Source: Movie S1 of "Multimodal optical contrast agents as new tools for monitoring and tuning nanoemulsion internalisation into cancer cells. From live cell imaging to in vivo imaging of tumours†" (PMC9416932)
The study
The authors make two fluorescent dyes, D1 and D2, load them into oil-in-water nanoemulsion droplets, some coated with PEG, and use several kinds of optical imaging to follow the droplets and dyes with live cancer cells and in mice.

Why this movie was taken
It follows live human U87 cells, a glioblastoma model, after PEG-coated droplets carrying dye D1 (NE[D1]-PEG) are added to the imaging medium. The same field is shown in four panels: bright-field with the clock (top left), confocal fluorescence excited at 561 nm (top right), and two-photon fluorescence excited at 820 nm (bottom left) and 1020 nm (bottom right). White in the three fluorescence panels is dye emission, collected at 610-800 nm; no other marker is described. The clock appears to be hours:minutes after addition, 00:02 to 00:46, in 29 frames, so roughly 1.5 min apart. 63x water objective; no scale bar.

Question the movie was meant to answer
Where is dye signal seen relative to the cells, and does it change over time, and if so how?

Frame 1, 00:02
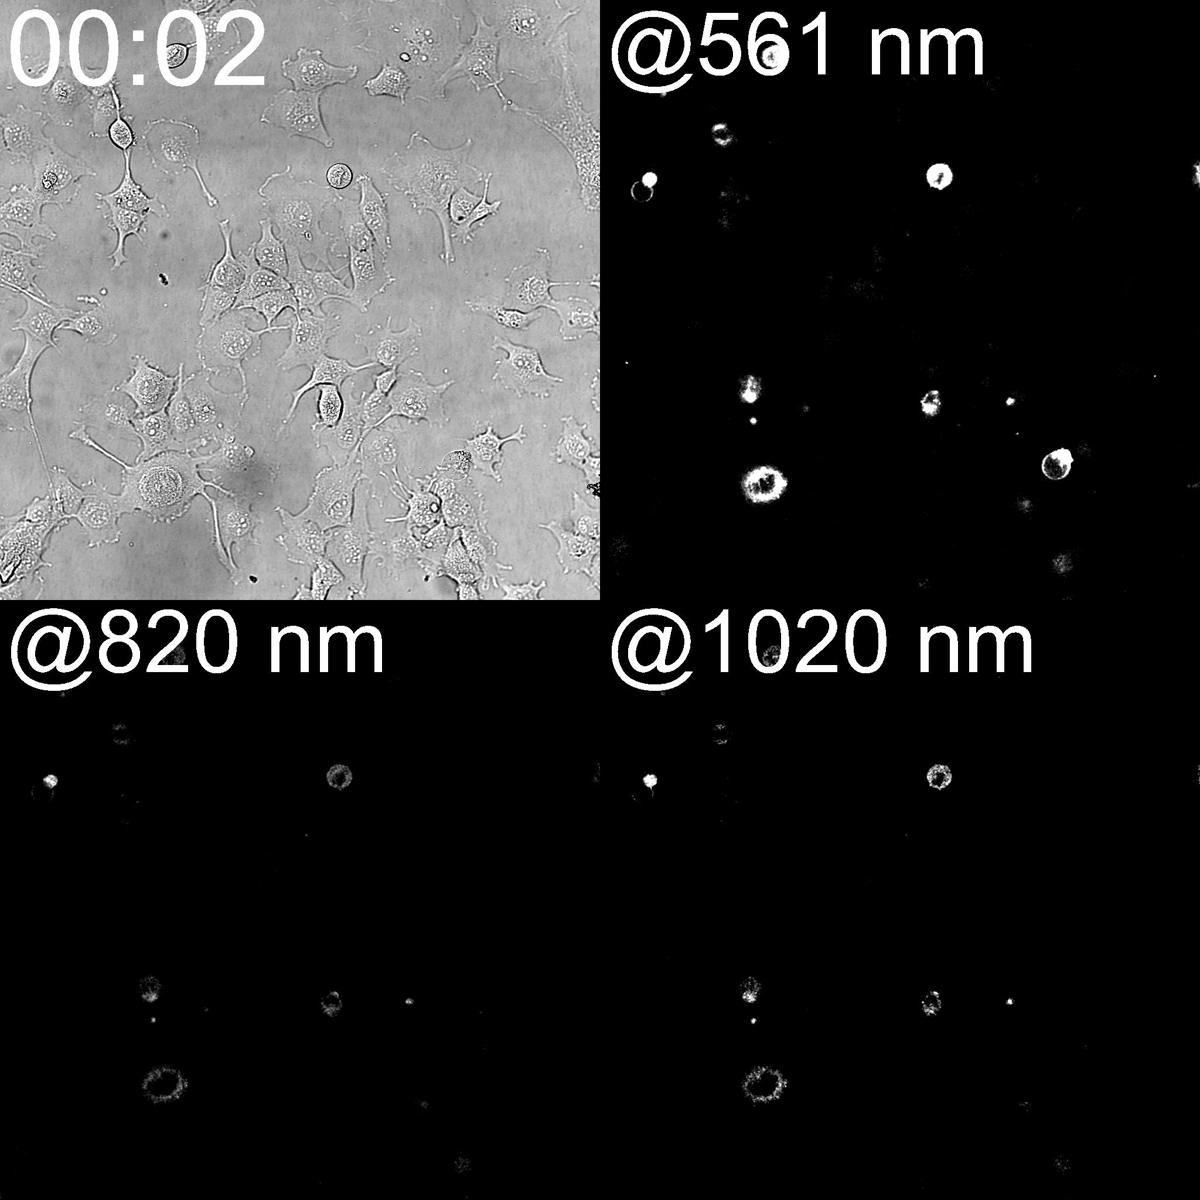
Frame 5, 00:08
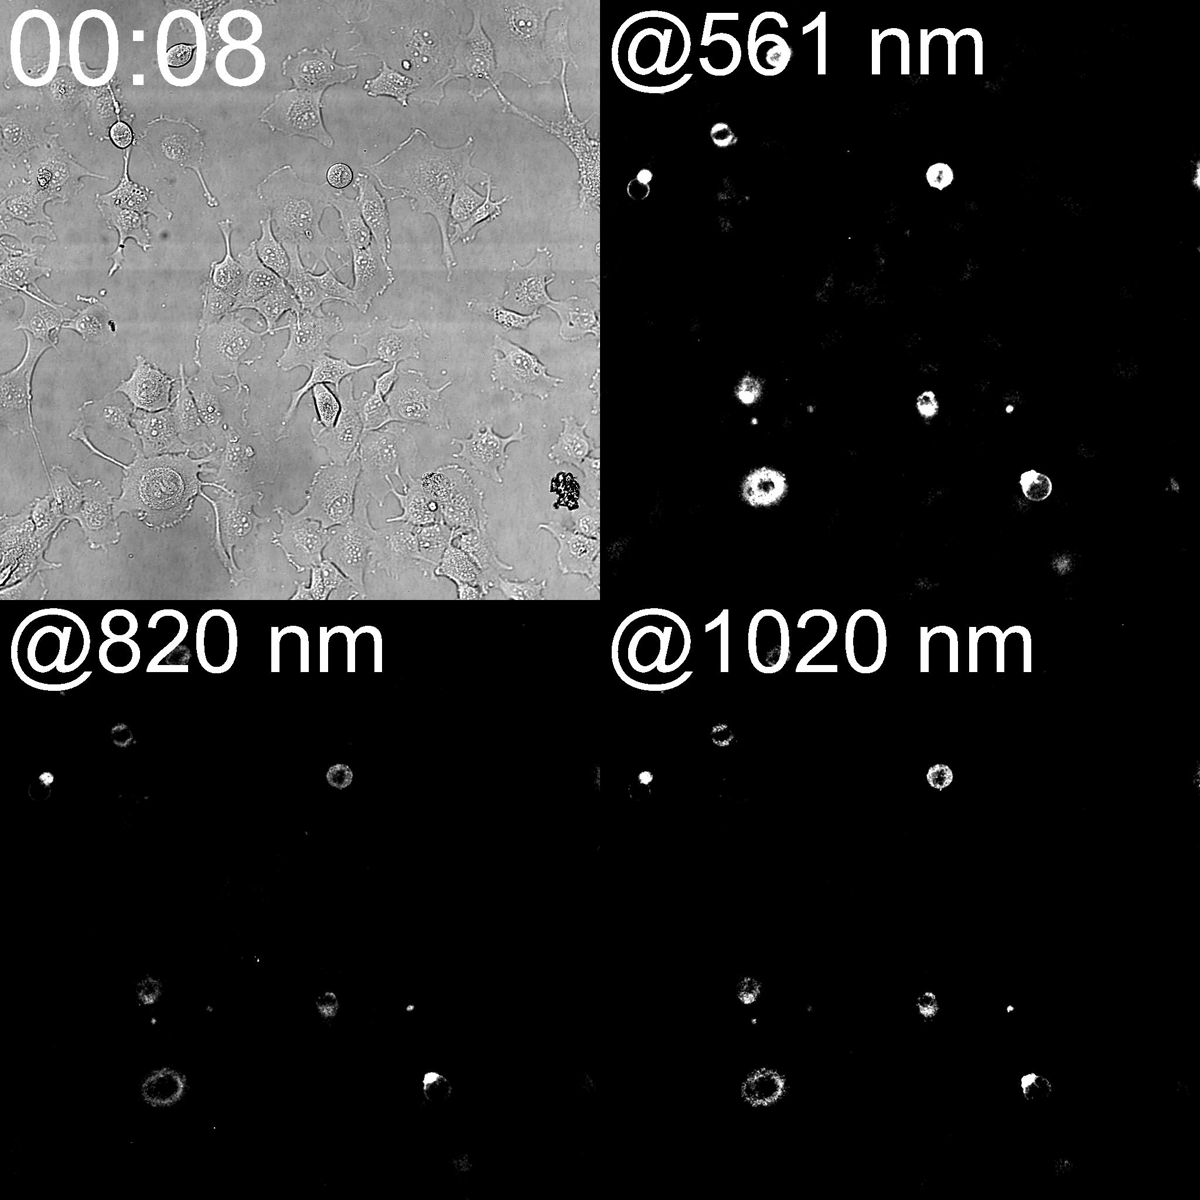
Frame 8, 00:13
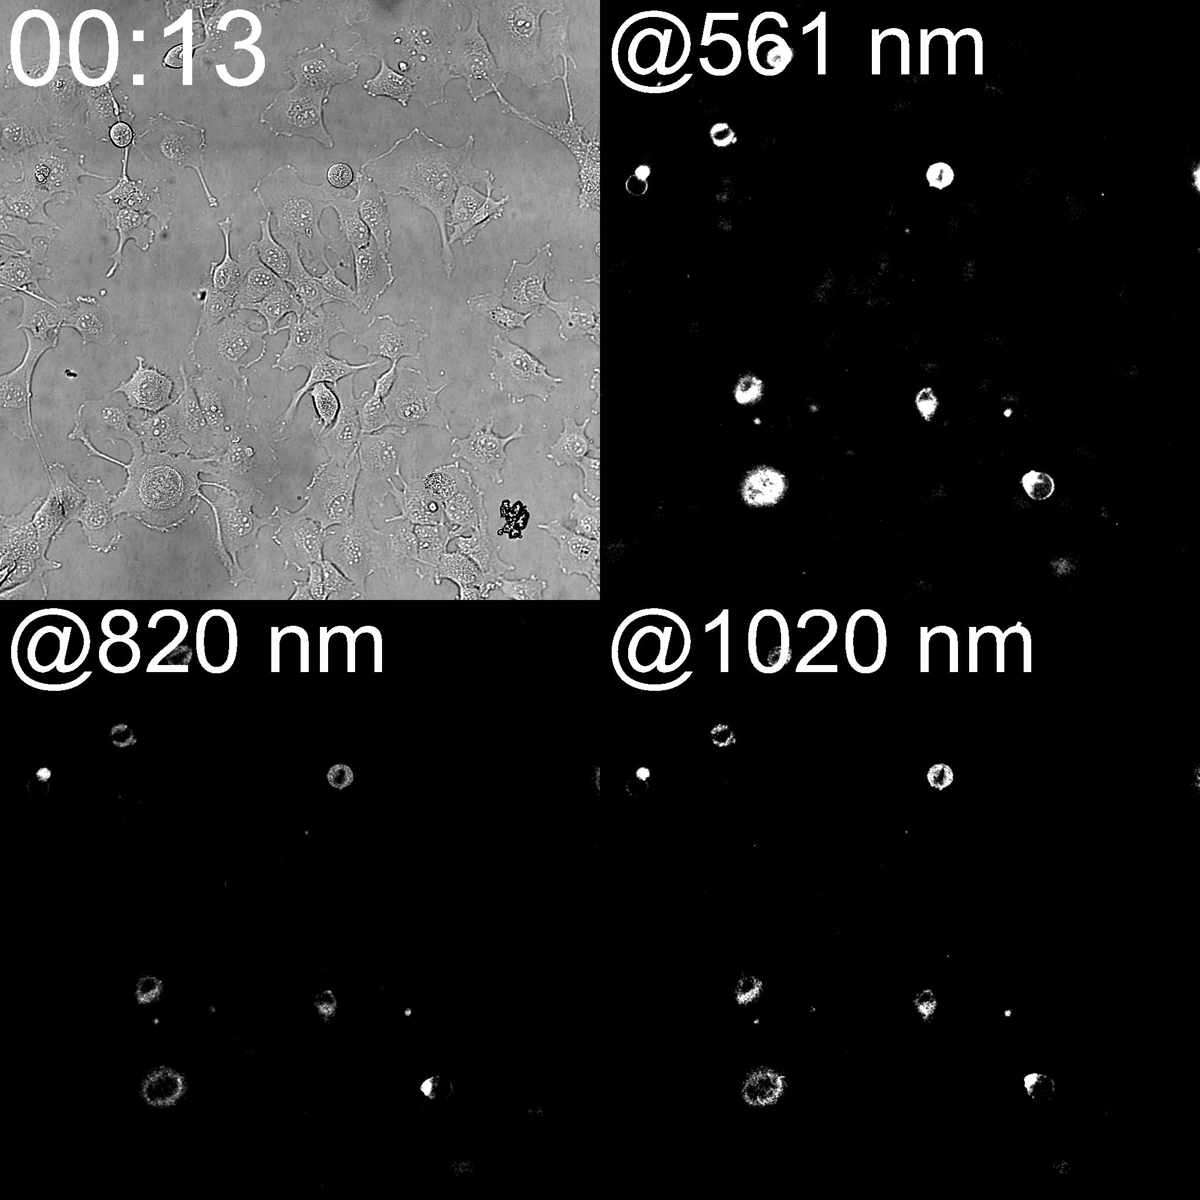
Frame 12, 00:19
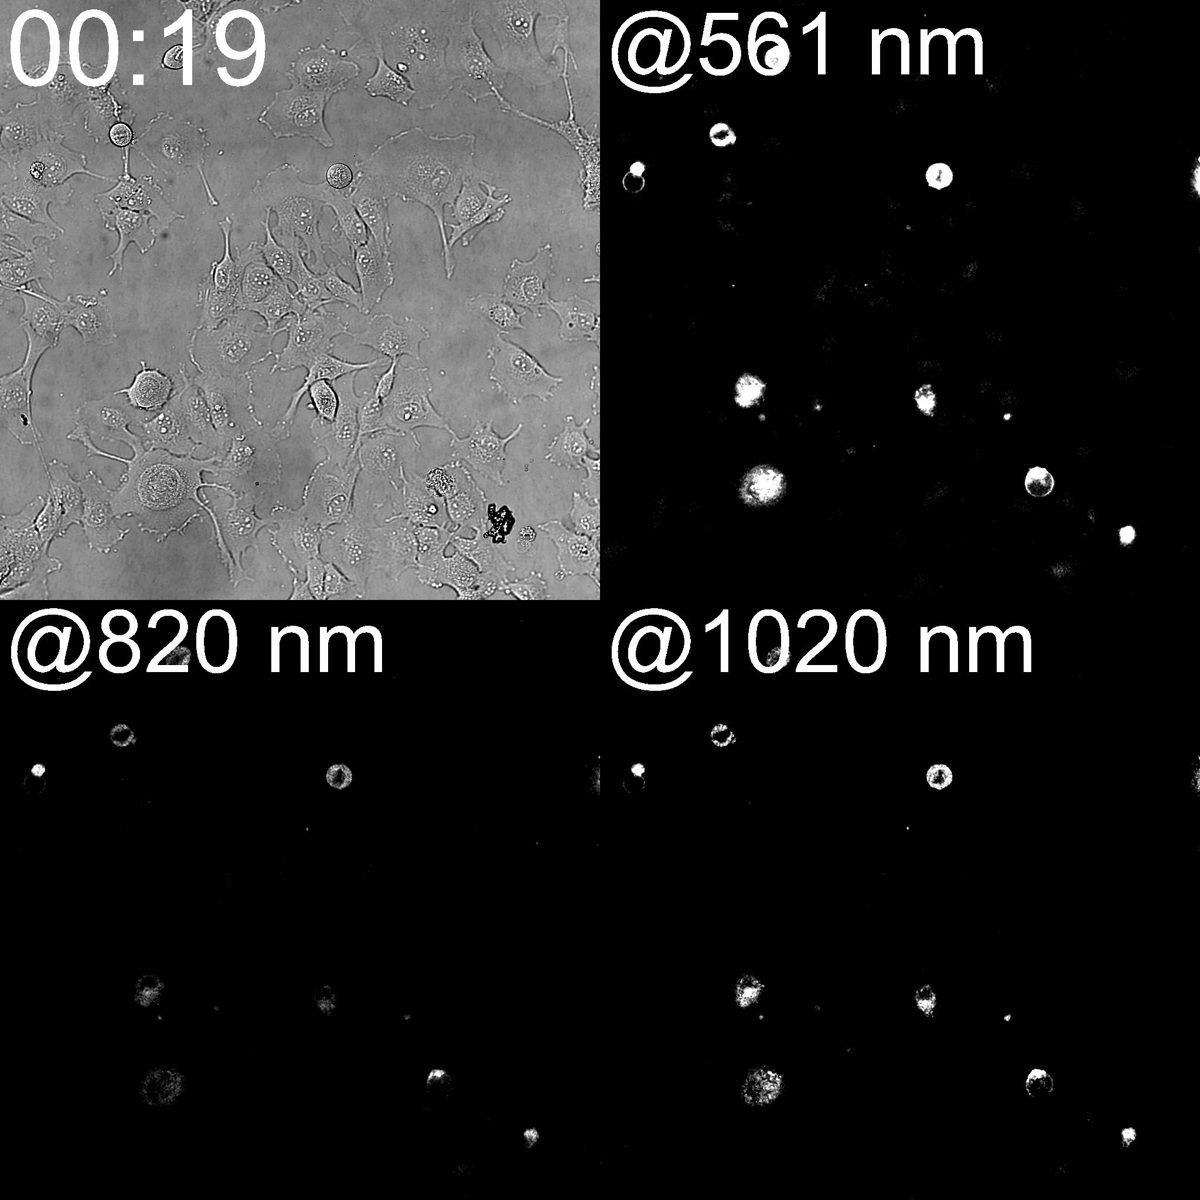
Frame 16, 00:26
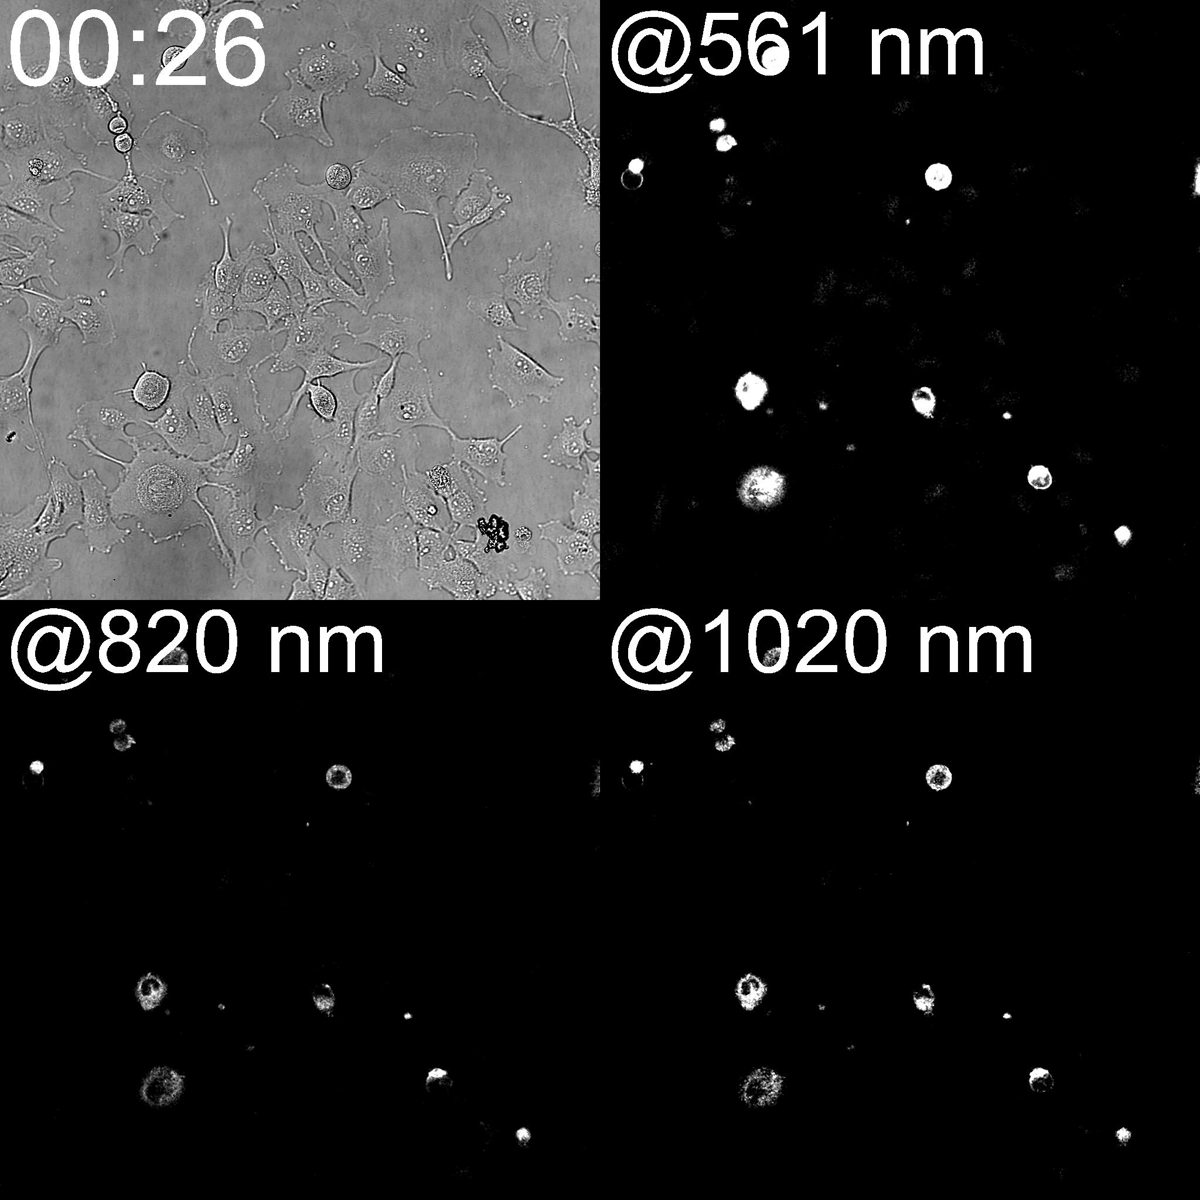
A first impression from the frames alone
A cell held in probable metaphase keeps gaining D1 at constant size. The sphere keeps its outline and dye-free bar while its 820 nm signal rises by about half from 00:03 to 00:18 (earlier measurement in the notes). Rounding is already complete, so growing height is a weak explanation. Clathrin-mediated endocytosis is shut down in early mitosis in other human cells [PMC3924242]. Inference: D1 may leave the droplets and partition into membranes directly, or enter by another route. A small focus drift or changing laser power could also contribute.

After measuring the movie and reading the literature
A dividing cell keeps gaining dye while round
One round cell, probably about to divide, grew about 40-60% brighter with droplet dye over some 20 minutes without changing size, but the movie cannot show how the dye enters, and the paper's own figures suggest the dye is D2 rather than D1.

How the dye enters cannot be tested with these movies: there is no cold treatment, inhibitor, separate oil label or total-volume measurement. What can be tested is whether one cell gained signal at constant size. It did.

A round cell in the upper centre has a dark bar, loses it at frames 15-16, elongates and becomes two-lobed. This is probably metaphase followed by division, though it blebs strongly, is small, and does not at first elongate at right angles to the bar. It is the only cell here with such a bar. Its 820 nm signal rises 1.50-fold from 00:03 to 00:18 and 1.62-fold by frame 15, then levels off. A stationary bright object rises 7-11% over the same period, so a cautious figure is 1.4- to 1.5-fold. The 1020 nm channel rises 1.48-fold and then slips back to 1.40, with clipping. The bright-field radius stays at 12.75 pixels for 17 frames. Drift alone is therefore a poor explanation.

The dye's name is insecure. The paper prints this field, including this cell before and after division, as NE[D2]-PEG, and prints the other movie's field as NE[D1]-PEG. The clocks say the opposite. The other movie shows the membrane outlines the text ascribes to D1, so I favour the figures.

In the second movie, 4 of 4 round cells tracked, chosen by eye, gain rim signal about 1.9- to 3.3-fold at near-constant radius; 2 of the 4 are seen to round up and divide. Two others start as a bright outline with an almost black interior, which suits dye entering the surface membrane. However, droplets stuck to the surface would look alike, and in the two dividing cells the interior brightens in step with the rim. In the main cell the signal is cytoplasmic. Cells that are not evidently mitotic also brighten, so the gain is not special to mitosis.

The premise that uptake stops in mitosis is too strong. Clathrin uptake stops in HeLa cells (PMC3924242), but clathrin-independent uptake is unchanged or raised (PMC5601673). The cell was also over half loaded at the first frame, so earlier dye may have redistributed.

The paper plots a mean rise over five cells per dye and proposes membrane fusion for D1. What remains new is small: a record of droplet dye rising through the round stage in one cell here and two in the other movie. The apparent mismatch between movie clocks and figures deserves a check by the authors.

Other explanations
1. Clathrin-independent uptake (about 0.25 as main cause). For: in HeLa and Cos-7 cells, mitotic transferrin uptake nearly stops but cholera toxin B uptake is unchanged or slightly raised (PMC5601673); grainy cytoplasmic signal here. Untested here.
2. Redistribution or brightening of dye taken up before frame 1 (about 0.2). For: the cell already has 0.89/1.55, about 57%, of its plateau at frame 1. Against: second-movie cells C and F are almost unlabelled before they round up.
3. Residual clathrin uptake (about 0.1). For: whether endocytosis is fully inactive in mitosis is debated; PMC6315415 cites a paper titled 'Clathrin-mediated endocytosis persists during unperturbed mitosis'. Against: PMC3924242.
4. Focus or laser drift (about 0.1 as whole cause). For: single plane, one reference up 11%, clipped black level may inflate percentages. Against: constant radii, another reference falling, known drops isolated at frames 12 and 18.
5. Growing height: weak to frame 17 (fixed radius); cannot be excluded after frame 20.
6. Dying rather than dividing cell (about 0.15). For: blebbing at frames 20-24, unequal final lobes, small diameter of about 10 um if the other movie's scale applies, and elongation beginning about 55 degrees from the bar rather than 90. Against: bar, its loss, elongation and two lobes in sequence.

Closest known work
Nearest: PMC5601673 (opened): in M phase clathrin uptake is inhibited while clathrin-independent uptake is unchanged or raised, in HeLa and Cos-7. Same: mitotic cells still take material in. Differs: protein ligands, not oil droplets; no single cell followed through division.
PMC9416932 (source, opened): same signal rise, averaged over 5 cells; proposes membrane fusion for D1; no mitotic stage in passages read.
PMC3924242 (opened): clathrin uptake off from just after prophase to late anaphase; supports the premise only for clathrin cargo.
PMC6315415 (opened in part): EGFR uptake in mitosis by a route it treats as differing from interphase.
PMC5855568, PMC7139958 (abstracts only): fusion of cationic liposomes with the plasma membrane; not in mitosis.
Left as new: only the single-cell record of droplet dye signal rising through the round stage, in 1 cell here and 2 in the second movie.

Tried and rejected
561 nm kinetics in this movie: saturated. Spread versus mitotic uptake: spread cells lie near the clip level and out of plane, so no comparison drawn. Gain special to mitosis: rejected. Other rounded objects here rise as much or more (object 7 2.2-fold, object 6 3.9-fold, frames 2-15), though their shapes change, and second-movie cells D (grainy or degenerating) and G (spindle-shaped) also rise (box means 3.2 to 13.0 and 5.0 to about 12-16). 
Measurements that do not rise steadily: object 8 here 5.1 to 6.6 with no clear trend; objects 1, 2 and 5 rise then fall; object 10 rises, falls, then rises; second-movie E falls after frame 10 as the cell leaves the box; B's rim falls from 93.9 to 84.4 at frame 12. 
Object 0 in a check is panel text and was discarded. Frames 12 (820 nm) and 18 (1020 nm) are acquisition drops. F's 1020 nm rim is erratic and its 820 nm rim noisy.

